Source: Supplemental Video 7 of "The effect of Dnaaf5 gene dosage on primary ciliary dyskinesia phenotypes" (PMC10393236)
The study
The authors use CRISPR-Cas9 in C57BL/6 mice to make a missense allele of Dnaaf5 (C498F, called MIS, matching a human patient variant) and a frameshift null allele. DNAAF5 is a cytoplasmic factor for assembling the dynein motors of motile cilia. They compare allele combinations in airway, brain ventricle, fallopian tube and sperm.

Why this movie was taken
It is part of the tests of sperm function; a companion movie shows wild-type (WT/WT) sperm. By its caption number and the supplement's list, this one shows sperm from MIS/MIS males, which carry two missense alleles; nothing printed in the frames confirms the genotype. Sperm in the study came from the cauda epididymis. Single greyscale panel, no fluorescent marker described. Whether this sample was capacitated or given 8-bromo-cAMP is not stated. Frame interval and scale are not given; the file has 512 frames.

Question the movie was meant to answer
Do sperm of this genotype move, and if so, how many and in what way?

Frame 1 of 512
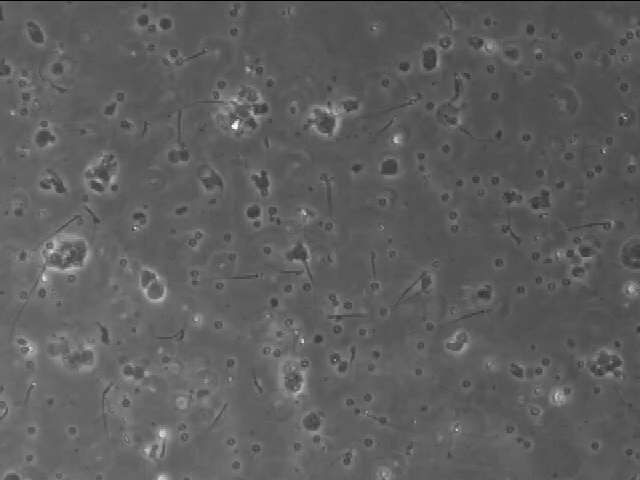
These are cells released from a mouse cauda epididymis, where sperm are stored. Each sperm has a hooked head and a long flagellum, thickest along the mitochondria-wrapped midpiece. Inside the flagellum, outer and inner dynein arms use ATP to slide neighbouring microtubule doublets; because the doublets are anchored and the motors are switched on in alternation, sliding becomes a travelling bend that pushes the cell forward. DNAAF5 is not part of that machine. It works in the cytoplasm beforehand, at an early step of putting both kinds of arm together, and flies lacking it have immotile sperm [PMC4168999]. A sperm short of DNAAF5 activity could therefore build a tail of nearly normal length that lacks working motors. The movie tests whether two missense copies, the presumed genotype, leave enough motors to beat.

The sperm here are sparse, perhaps a few dozen, and many flagella lie straight or gently curved, with a few sharply angled and several touching cell clumps. Tails have therefore formed, but a single frame cannot separate paralysed from briefly straight. Round cells and clumps outnumber the sperm: the small uniform discs are probably red blood cells or shed cytoplasmic droplets, the larger ones perhaps immature germ cells or epithelial debris. The wild-type companion field also holds only a few dozen tails among round cells, so this mixture says little about sperm output.

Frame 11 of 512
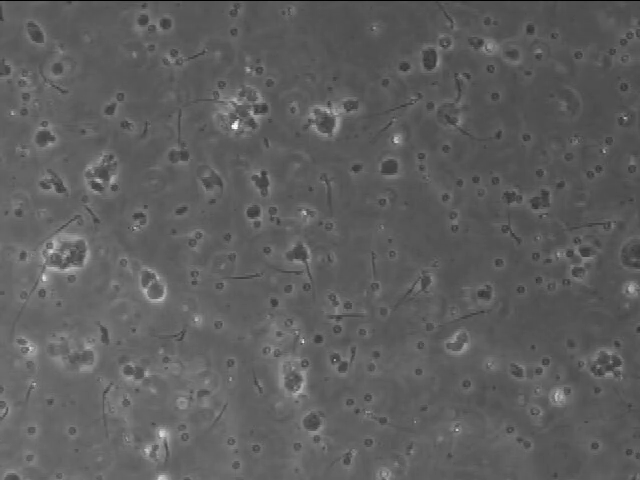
Several of these sperm are already moving their flagella, but none makes visible headway. The sperm near the upper-left edge unbends, the one at the right edge starts to arc, the short sperm above the upper-right round cell sweeps its free tail sideways, and a tail near the bottom left swings across its attached upper end. The sperm lying free near the field's centre makes a smaller change, from nearly straight to a shallow curve. Most other flagella keep their shape.

The round cells around them hold their positions, so fluid flow does not explain the bending and is not hiding any swimming. Neighbouring tails move by different amounts and in different directions, which probably means that some dynein arms were assembled and slide doublets in these cells. Over one short stretch a passive push on a tethered tail could look the same, and heads stuck to the glass would stop even a beating sperm from advancing. Regular repetition in the same tails would point to motor activity.

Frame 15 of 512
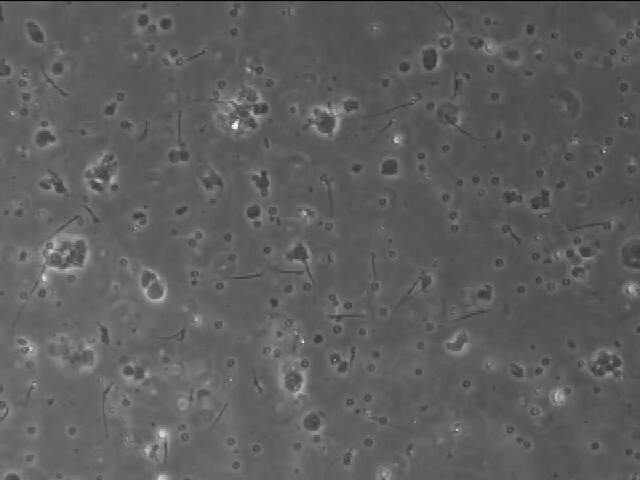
The sperm remain in place while their flagella go through parts of a stroke. The sperm near the upper-left edge straightens a shallow curve, the right-edge tail reaches the end of one swing, and the short sperm rising above the upper-right round cell bends its free end the other way. The tails near the field's centre nearly hold their shapes, as does the sharply angled sperm below them, and no head swims off.

A working axoneme switches dynein activity from one side to the other, so each bend is followed by a reverse bend that travels along the tail. Only four frames pass here, less than a full stroke in these cells, so this stretch cannot show whether the bends reverse regularly or travel. It also says little about the quiet tails: the fixed angle could be a structural kink, a flagellum locked in one bend, or a cell that is dead or stuck.

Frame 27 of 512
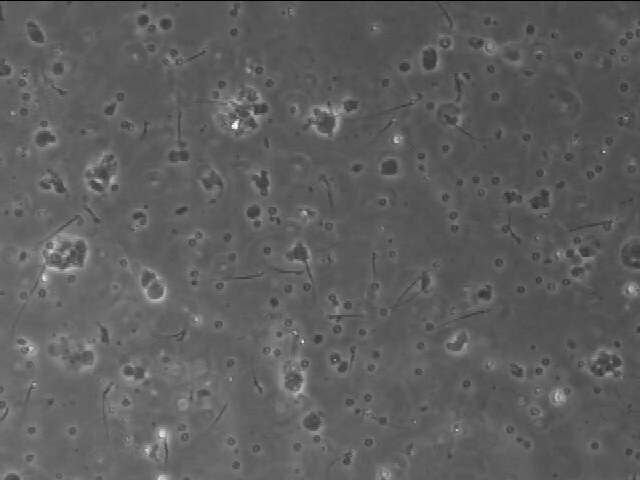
Some of these sperm beat regularly without swimming. The upper-left sperm goes from straight to a marked bend, its second stroke since the start, and the right-edge sperm swings back and returns to its arc. In both, one full stroke takes about 12 frames. The bottom-left tail and the short sperm above the upper-right round cell also swing back and forth. Bending, straightening and rebending of the same tails, while neighbouring round cells stay put, favours dynein-driven sliding over drift or jostling. Some motors therefore probably reached these axonemes, although which arms are present cannot be seen.

The free sperm near the centre flexes less, the sharply angled sperm left of centre changes its bend only slightly, and straight ones such as the horizontal sperm below the centre hold their shapes. Activity thus differs from cell to cell, perhaps because motor loading varies, though adhesion or loss of viability could also silence some tails.

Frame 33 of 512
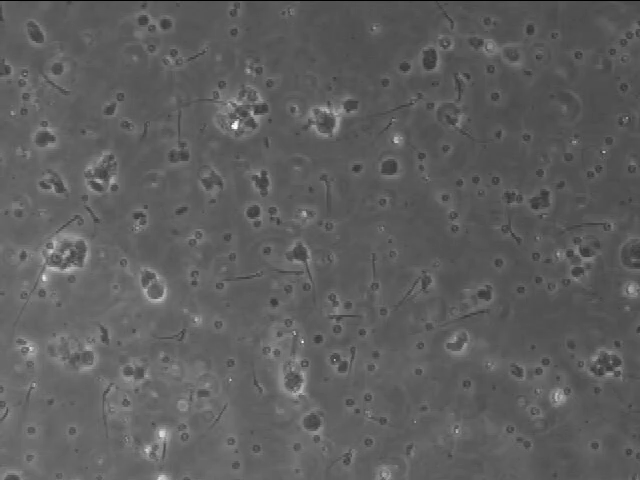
The active flagella are reversing the bends they had just formed, as expected if dynein activity switches on and off, or changes sides, at a steady pace. The upper-left sperm, sharply bent before, straightens again about half a stroke later. The right-edge sperm relaxes and heads toward the other end of its swing. The tail touching the upper-left cell clump shifts and becomes easier to see, perhaps by swinging into focus, and the free sperm near the centre loses its curve.

Elastic recoil could straighten a tail once its motors release, so only the bending strokes need active force; recoil alone, however, would not keep starting new strokes. No head swims off. Heads may be attached, and bends this small would in any case give little thrust. Other tails, including the horizontal one below the centre, barely change.

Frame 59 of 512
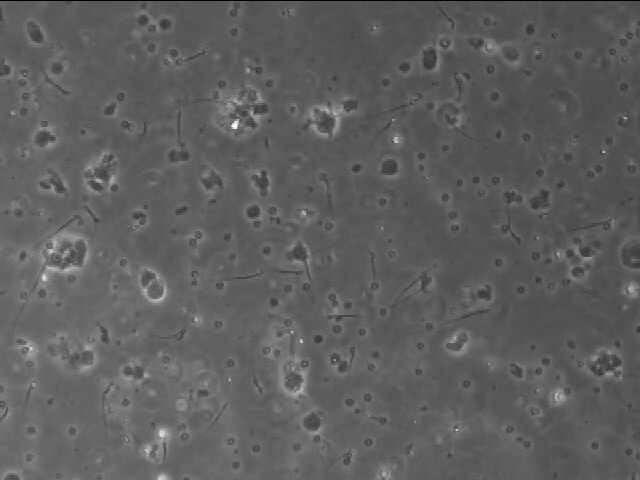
At least two of these sperm keep a steady beat in place: over this stretch the upper-left and right-edge flagella each complete about two full strokes, one every 12 frames or so. Such even repetition needs an energy source that keeps switching, so dynein arms in these tails are probably working through alternating cycles. In the upper-left sperm the thick head-and-midpiece end leads and the thin end follows part of a beat later, as a bend passing down the tail would give, though rocking about the attached end contributes.

Other active cells have their own pace. The bottom-left tail swings more slowly, the short sperm above the upper-right round cell bends from side to side, and the free sperm near the centre flexes only slightly. Because neighbours differ in rhythm, no shared current or vibration can drive them all. No head swims off, and the horizontal sperm below the centre keeps its shape. Such still tails may lack enough working arms to start a bend, or the cells may be dead or stuck.

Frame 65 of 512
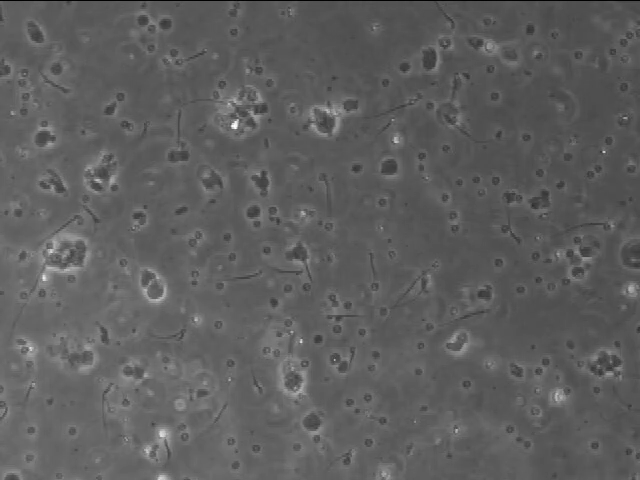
The active sperm go through another half-stroke within six frames. The right-edge sperm arcs again and the upper-left sperm rebends toward its thick end, both in step with the beat they have kept since the start. The bottom-left tail swings outward, the tail at the upper-left clump arches, and the free central sperm loses its slight curve.

These tails change in different directions and at different rates while the round cells between them hold still, so a shared current cannot explain them. Their regular repetition makes dynein-driven sliding likely, so the presumed two missense copies probably permit some motor assembly. The bends are shallow and the cells gain no ground; weak bending and adhesion could each explain that. The horizontal sperm below the centre and the sharply angled one remain nearly unchanged.

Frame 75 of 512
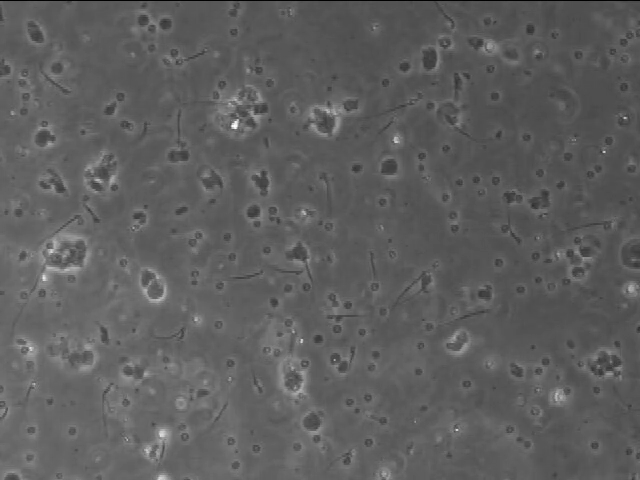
The active sperm keep beating without a break. The upper-left sperm straightens at one end of its swing, by now having completed about six strokes, and the right-edge sperm passes through nearly one more, so what looks at widely spaced moments like an isolated twitch is a continuous oscillation. The bottom-left tail swings from one side of its attached upper end to the other, and it takes longer over each stroke than those two. That could mean dyneins on opposite sides of the axoneme take turns, but pivoting at the attachment or elastic recoil could supply one direction.

The tail arching from the upper-left cell clump flattens and fades, probably as part of it leaves focus. The same cells repeat while their neighbours stay quiet, which fits motor activity confined to a subset rather than jostling. No sperm swims off. The horizontal sperm below the centre is unchanged, and the sharply angled one nearly so.

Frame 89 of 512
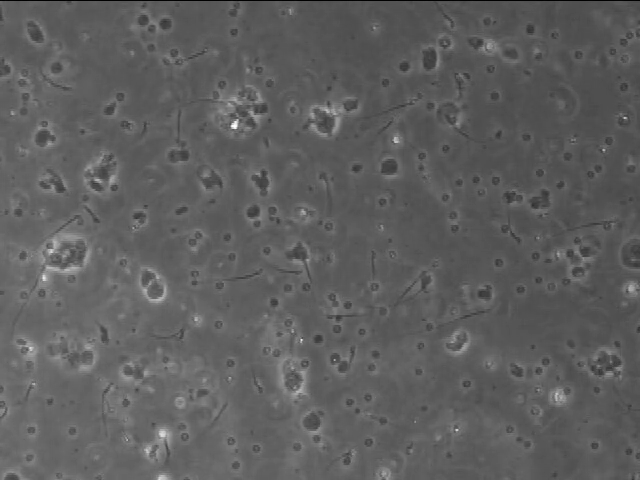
The active sperm go on beating without swimming, so their axonemes probably still contain working dynein. The upper-left sperm completes one stroke and is bent again, and the right-edge sperm makes about another. The bottom-left tail swings back across its attached upper end and becomes gently curved; a swing in each direction favours active, possibly alternating sliding over a single nudge. The tail at the upper-left clump drops into a straight outward slope and then arches again, a larger and slower stroke than theirs.

The two nearly parallel flagella that meet at a dark body just right of the centre also oscillate, one of them clearly, so the active group includes cells beside debris as well as free ones. The sharply angled and horizontal sperm stay nearly unchanged, so activity remains confined to a subset, and no sperm makes headway.

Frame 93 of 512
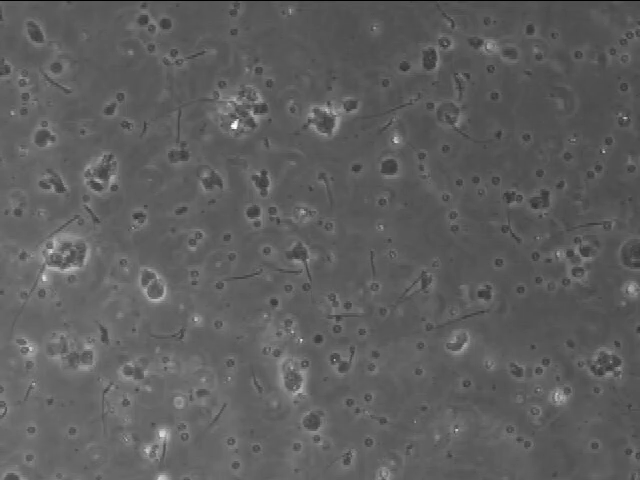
Only part of a stroke passes in these four frames: the upper-left sperm moves from bent to straight, and the bottom-left tail swings back across its attached upper end. The tail at the upper-left clump lengthens from a short arch into an outward slope; some of that length could come from tilting into focus.

These reversals fit the beat the same cells have kept so far, with dynein working against an anchored or stalled cell among round cells that stay put. Each stroke in the fastest tails spans about ten frames, so the recording samples it well and is unlikely to be hiding a much faster wave in them. The lack of progress is therefore real rather than a gap in sampling. The sharply angled and horizontal sperm stay quiet.

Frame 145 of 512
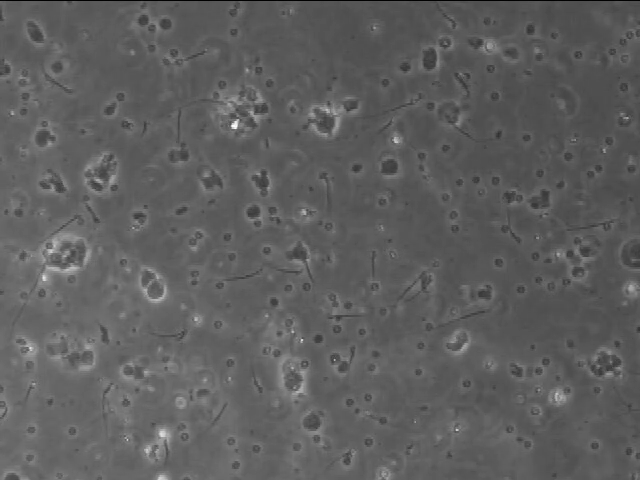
Over this longer stretch the active sperm keep beating without gaining ground, so their axonemes still have ATP and dynein to spend it on. The upper-left and right-edge sperm each complete about four or five strokes at much the same pace as before. The tail at the upper-left clump drops and arches in larger, slower strokes, and the bottom-left tail keeps swinging across its attachment. The short sperm above the upper-right round cell tilts from upright to a new slant, and the paired flagella right of the centre go on oscillating.

These are the same cells as before, so the active subset looks stable, with little sign that quiet sperm are being recruited. Differences in motor loading could explain that, but so could adhesion or cell death. The sharply angled and horizontal sperm remain nearly fixed. The upper-left sperm's thick end has swung round slightly as it beats, while the round cells hold their places; that is turning about an attachment rather than swimming.

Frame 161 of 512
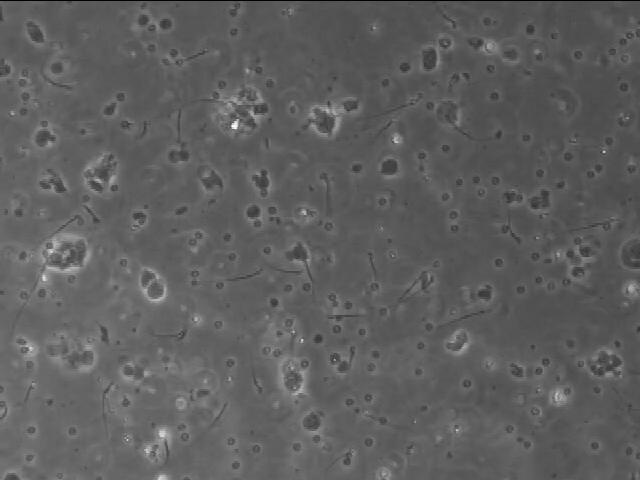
The active sperm keep beating in place, so motor activity in this subset continues without fading or building into swimming. The clearest change is in the short sperm above the upper-right round cell: from a slant it pivots, blurs and shortens within about ten frames, then stays foreshortened, so its tail has probably swung partly out of the focal plane about a fixed upper end. The upper-left sperm goes through one to two more strokes, and the right-edge sperm about one.

The tail beside the upper-right round cell flexes slightly along a curve that ends at a small dark body, which has stayed put. That body may be the head end of the same sperm; if so, the flagellum is held near both ends and could not swim even with good motors. The horizontal sperm stays still, the sharply angled one nearly so, and no sperm swims off.

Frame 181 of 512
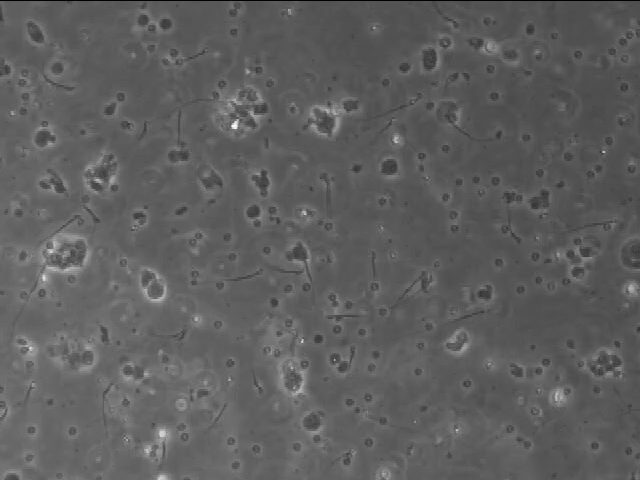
The free central sperm completes a full bend-and-release stroke, so its flagellum is cycling faster than the more widely spaced comparisons suggested. Its tail bows to one side partway through this interval and is straight again by the end, while the hooked head stays in place. That fits residual dyneins sliding doublets and then letting go, with an anchored or stalled head leaving the tail to do the moving. The bow shows no clear progress from base to tip.

Other active cells keep going: the upper-left clump tail lengthens into its outward slope again, the bottom-left tail swings back across its attachment, and the short upright sperm below the centre tilts toward vertical. A tail low in the field also becomes longer to view, probably by entering focus.

The curved tail meeting the small dark body barely changes, which fits restraint near both ends but does not prove it. The horizontal sperm remains still, and no head advances.

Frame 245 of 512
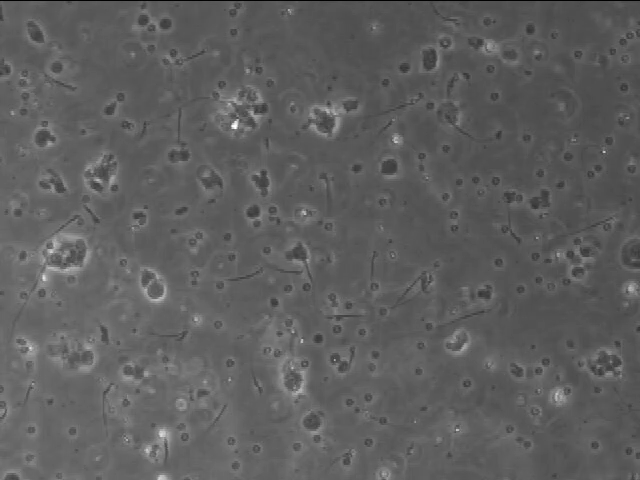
The same sperm go on beating in place almost halfway through the recording, so ATP and working dynein still appear to be available in this subset. A sperm at the top edge now shows the fastest rhythm: its thick end flicks up and down about once every seven frames, roughly nine strokes in this interval. The upper-left sperm completes about five or six slower strokes, and the bottom-left and upper-left clump tails keep swinging at their own, slower pace. Different rates side by side mean each axoneme sets its own rhythm.

The upper-left, right-edge and top-edge sperm are also turning. Since the start each has rotated by some 10-30 degrees about its thinner, probably attached, end, the right-edge tail becoming steeper and the other two flatter. Lopsided strokes could crank a tethered cell round in this way. A hook-headed sperm in the lower left flexes more weakly, and the tail reaching the small dark body flattens and fades near it. The horizontal sperm stays rigid. With no cell swimming off, weak bending and adhesion both remain possible causes.

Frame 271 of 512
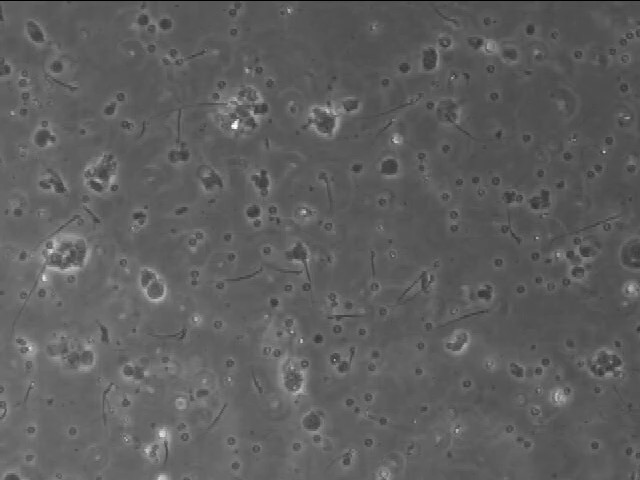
One of the active sperm now moves out of the focal plane, so its flagellum is working in three dimensions. The short sperm above the upper-right round cell leans over into an arch, holds it for several frames, then shortens until only a bright speck remains. It probably pivots end-on about a tethered point, since the speck stays near where the cell was; detachment and sinking or drifting away would look similar, so its return would settle this.

Other axonemes continue to beat. The top-edge sperm makes about three more quick strokes, the upper-left sperm about three slower ones, and the upper-left clump tail drops and recovers twice. The hook-headed sperm in the lower left curves again. Dynein therefore probably still drives sliding here, without progressive swimming. The horizontal sperm and many others remain still. Foreshortening means some earlier length changes could also have been out-of-plane bending.

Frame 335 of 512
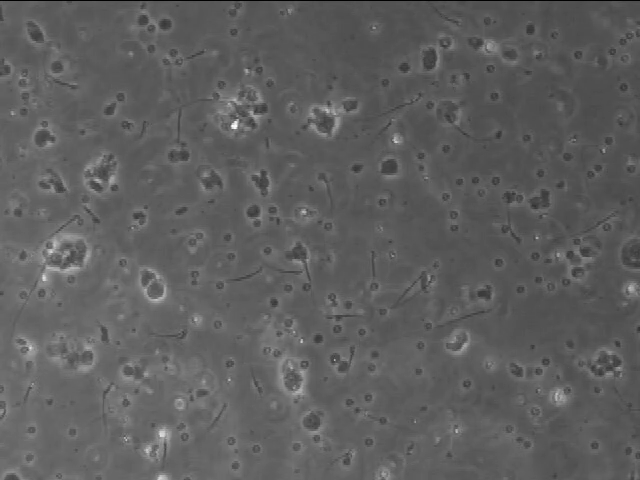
The short sperm that had pivoted out of focus shows itself again, so it was tethered rather than lost: for about ten frames a short dark piece of tail reappears beside its upper end, then tilts back into a bright speck that keeps shifting about the same spot. Its flagellum is therefore still being moved, mostly along the line of sight.

The rest of the active subset is also beating, so these flagella evidently retain usable ATP and some working dynein. The upper-left sperm makes about five strokes and the top-edge sperm about eight or nine, while the hook-headed sperm in the lower left flexes slightly several times. The right-edge tail, now clearly steeper than at the start, still oscillates about every 12 frames toward the end of the interval. The tail below the upper-right round cell again curves clearly up to the small dark body, which favours one flagellum held near both ends. No sperm swims off, and the horizontal sperm stays still.

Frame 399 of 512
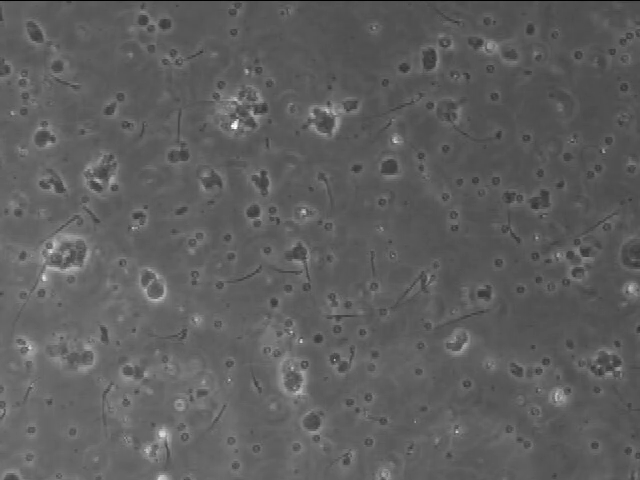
The active subset is still beating in place, so these flagella retain ATP and working dynein late in the recording. The upper-left sperm makes about six or seven strokes, with its largest excursions now in the thinner part of the tail rather than at the thick end. The right-edge sperm makes about five around its new, steeper position, and the top-edge sperm flicks about every seven frames. The hook-headed sperm in the lower left stays flat through the first part of the interval and then bends again, so it works in bouts rather than at a steady rhythm.

The upper-left clump tail drops and recovers in two large strokes and ends almost out of focus. The bright speck of the short sperm rises and dips repeatedly without leaving its place, further evidence of a tethered, still moving flagellum seen nearly end-on. The tail meeting the small dark body fades and then reappears along nearly the same curve. The horizontal sperm stays rigid and no sperm swims off: strokes continue without becoming swimming, whether limited by weak bending, adhesion or both.

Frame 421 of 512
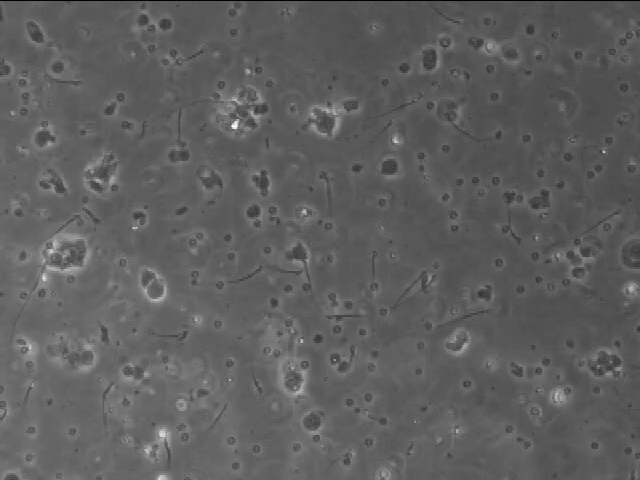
The hook-headed sperm in the lower left is in one of its active bouts. Its flagellum lies nearly straight, bows into a clear curve for about six frames, and straightens again, all while the head stays put. Dynein probably engages and then disengages here, with the elastic axoneme supplying part of the return.

The steadier cells continue as before. The upper-left sperm makes two strokes and ends bent, so that part of its tail lies flatter; the right-edge sperm also makes about two, and the top-edge sperm about three. The free central sperm straightens, and the upper-left clump tail drops and then comes back into view, which supports it having swung out of focus rather than been lost. The speck of the short sperm keeps moving about its tether.

The horizontal sperm stays rigid and no sperm swims off. The defect therefore looks less like total paralysis than beating too weak or too restrained to propel.

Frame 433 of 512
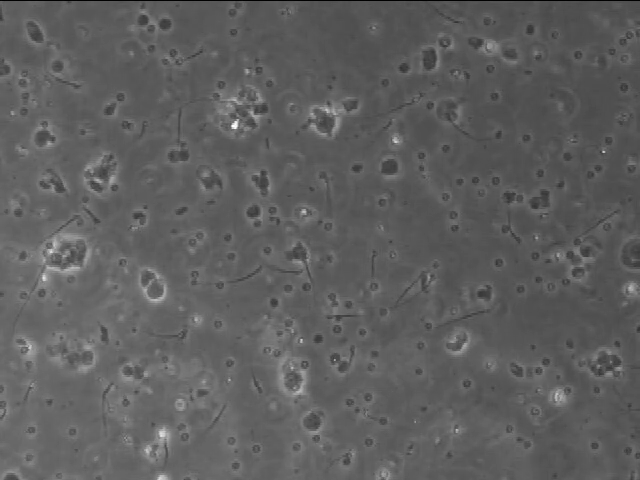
The steady beaters do not all keep perfect time. The upper-left sperm, flat at the last note, tilts straight within a few frames and then almost rests there for about ten, missing most of a stroke, while the top-edge sperm goes on flicking every seven frames and the right-edge sperm makes about one more stroke. A pause in one cell while others carry on means that each axoneme's switching is its own, perhaps unreliable when few motors are present.

The hook-headed sperm in the lower left bends from nearly straight, holds a shallow curve for about six frames and releases it again. The sharply angled sperm left of centre shows a thin distal tail running toward a neighbouring round cell, so its apparent stillness describes mainly the thicker, more easily seen part. Contact with that round cell could restrain the tail, but overlap in projection would look the same.

The bottom-left tail swings across below its attachment. The horizontal sperm stays rigid, and no sperm swims off.

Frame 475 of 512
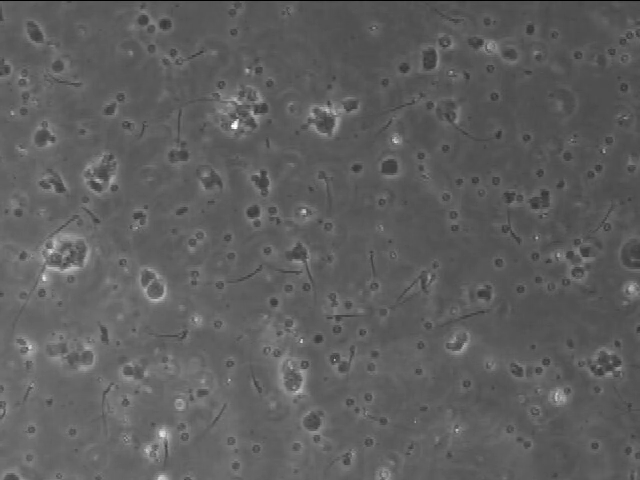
The active sperm are still beating near the end of the recording, and the right-edge sperm now shows its largest strokes: its flagellum bows and straightens every 12 frames, more than three times here, while staying steeply tilted. Its steep arc at the end of the interval is one phase of that beat. The upper-left sperm resumes its rhythm with three or four strokes, and the top-edge sperm flicks about six times. ATP and working dynein therefore persist in these tails without producing progress.

The hook-headed sperm in the lower left bends in brief bouts, and the free central sperm leans slightly. The sharply angled sperm's thin distal tail fades in and out near the round cell while the thicker part holds its shape; tilting through focus explains this better than bending of the visible part. The tail beside the upper-right round cell again runs clearly to the small dark body, further favouring one tethered sperm. The speck of the short sperm keeps shifting in place. The horizontal sperm stays rigid, and no sperm swims off.

